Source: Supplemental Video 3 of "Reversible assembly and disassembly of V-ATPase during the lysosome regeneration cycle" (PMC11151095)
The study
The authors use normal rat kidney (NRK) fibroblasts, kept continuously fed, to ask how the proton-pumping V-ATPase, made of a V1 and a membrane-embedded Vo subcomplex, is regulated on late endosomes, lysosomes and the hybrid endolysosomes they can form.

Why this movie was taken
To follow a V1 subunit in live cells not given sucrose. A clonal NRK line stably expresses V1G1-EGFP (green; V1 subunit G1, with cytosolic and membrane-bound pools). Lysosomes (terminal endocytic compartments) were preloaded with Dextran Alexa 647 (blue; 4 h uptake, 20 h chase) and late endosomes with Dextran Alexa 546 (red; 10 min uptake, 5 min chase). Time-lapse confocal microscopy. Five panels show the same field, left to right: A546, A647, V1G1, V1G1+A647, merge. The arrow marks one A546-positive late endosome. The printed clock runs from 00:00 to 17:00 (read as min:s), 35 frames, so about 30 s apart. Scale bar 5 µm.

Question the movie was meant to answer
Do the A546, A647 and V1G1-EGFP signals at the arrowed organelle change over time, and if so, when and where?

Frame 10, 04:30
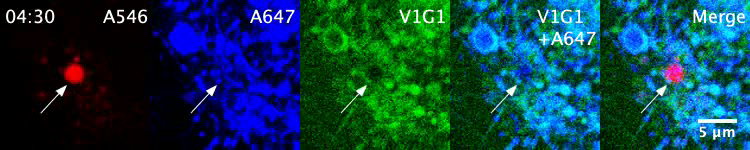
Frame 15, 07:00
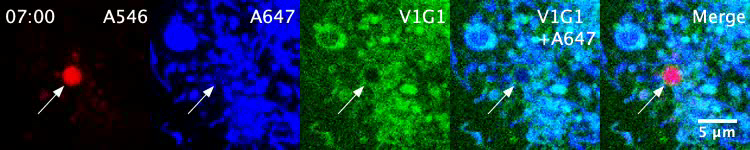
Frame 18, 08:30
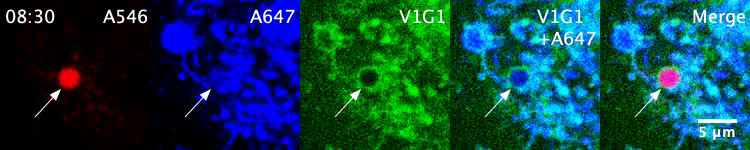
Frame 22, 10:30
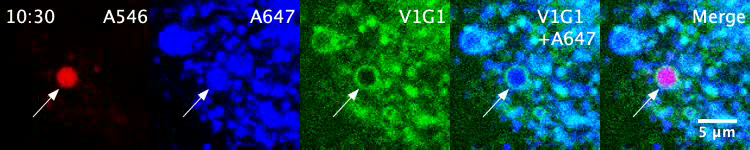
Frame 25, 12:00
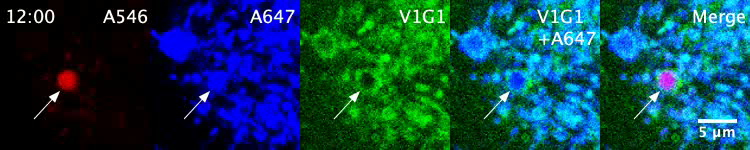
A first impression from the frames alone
V1 appears with the first trace of lysosomal content and forms a nearly complete rim before the large content step. Seen: no detectable V1G1 rim or retained A647 up to 05:30. From 06:00 there is a weak A647 haze with a partial V1G1 rim. The rim is clear by 08:00-08:30, while the strong A647 fill appears only at 10:00. Inference: V1 on the membrane does not scale simply with the amount of lysosomal fluid received. Small early contacts could trigger docking of cytosolic V1 onto Vo already in the endosome, or could deliver membrane (Vo, or assembled pumps) out of proportion to fluid. Order at 06:00 is unresolved at 30 s sampling, this is one organelle, and apposed V1-rich lysosomes may add to the faint early rim.

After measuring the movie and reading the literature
Proton-pump coat appears before main lysosome fusion
In one late endosome, the removable half of the proton pump reached roughly three quarters of its later surface level before the largest gain of lysosome contents, an order the authors' own graph already shows and that their other examples mostly do not repeat.

A late endosome merges with lysosomes to become an acidic endolysosome. When does V1, the detachable half of the proton pump, arrive? The first reader saw a V1 rim form on the arrowed endosome soon after the first lysosomal dextran and before the large filling step.

Limits first. This is one organelle. No Vo was imaged during such a fusion and no pool was bleached, so cause is untested. The one repeat test available, on published traces, went against a general rule: among four organelles with an abrupt A647 step, only this one had most of its V1 beforehand; S5A, B and F had about 10-30% (by eye).

For this organelle the order is real. Rim V1 averages zero in frames 1-12, 20 grey levels in 13-16, 44 in 17-20 and 53-61 afterwards. Uniform A647 appears at 05:30-06:00, reaches 171-184, then jumps to 243 at 10:00. The pre-step rim is 0.75 of its later mean (range 0.62-0.90; 0.73-0.81 across 14 measuring choices). The 08:00-09:30 rim beats all but 0.5% of null windows; the 06:00-07:30 rim beats only 95%, and frames 1-3 overlap it. A647 clipping after 10:00 hides part of the fill.

The reading that V1 does not scale simply with fluid is partly supported. The two rise together before the step (rho 0.88, eight frames) and in S5C, D, E and G V1 roughly follows A647. They part at the steps, here with V1 ahead, in S5B with V1 far behind. Slow docking of cytosolic V1, paced by time since first mixing, fits both. Indirect support: most V1G1-EGFP is cytosolic, and on sucrosomes V1 returns after bleaching whereas Voa3 does not. Import of assembled pumps remains possible.

The paper already holds the result. Fig. 5A shows the rim at 480 s under 'Kiss & Run' and the fill at 600 s; Fig. 5B plots V1 about doubling before the jump, some 55-60% of its final rise. A reviewer raised import versus docking. Earlier work showed dextran entry preceding cathepsin activity.

One small point remains. Fig. 5B's A647 curve at 240-330 s does not match the movie, which shows a patchy signal at 04:00-04:30 and a dark core at 05:00, as does Fig. 5A at 300 s. The published lag for this organelle leans on that stretch. A different ROI or source data could explain it, so I do not press it.

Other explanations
1. Import of assembled pumps or Vo-rich membrane out of proportion to fluid: about 20%. For: membrane and lumen need not move in one ratio; no Vo imaged in an untreated fusion. Against: Voa3/LAMP1 colocalization is constant during sucrosome formation and the authors call import 'extremely unlikely', but that is sucrosome evidence; in S5B a large content step brought little V1 at once.
2. A small first contact triggers near-full V1 loading: about 8%. For: this organelle. Against: S5A, B and F.
3. Apposed V1-positive lysosomes mimic the rim: about 5% for the clear 08:00-09:30 rim; about 40% as a contributor to the faint 06:00-07:30 rim (5% of null windows match). Against: the clear rim follows the organelle edge and persists to 17:00.
4. Focus drift exposes an existing rim: about 2%. For: shallower green hole at frames 7-10, field green rising. Against: A546 core (230-246) and area (307-380 px) are steady over frames 1-20.
5. Clipping creates the order: unlikely; it understates the fill step.

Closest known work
Nearest: PMC11151095 (source, opened): same organelle and same order, plotted in Fig. 5B. Left as new: only a rim-specific level with a range, and the 240-330 s mismatch.
PMC5026700 (Bright 2016, passages opened): same loading scheme and cells; lysosomal dextran always enters before cathepsin product appears. Same event, but the readout is cathepsin activity, not V1.
Not opened (search openings only): PMC8186482, kiss-and-run and pore formation in HeLa; PMC12527914 and PMC13534531, mRAVE-driven V1-Vo assembly.

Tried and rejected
V1 leading the first A647: not supported; change point at frame 13 for both in frames 1-20, and lag correlations are uninformative. True transfer at 04:00-04:30: patchy and lost by 05:00, so rejected as retained content. ROI size or median as the cause of the Fig. 5B mismatch: none fitted. Rim fraction as a product of annulus, baseline or rising field green: stable at 0.73-0.81. Left-half rim: noisy baseline. Early V1 loading as a general rule: 1 of 4 stepped organelles. Movies S1, S2, S4 as repeats: no dextran mixing.

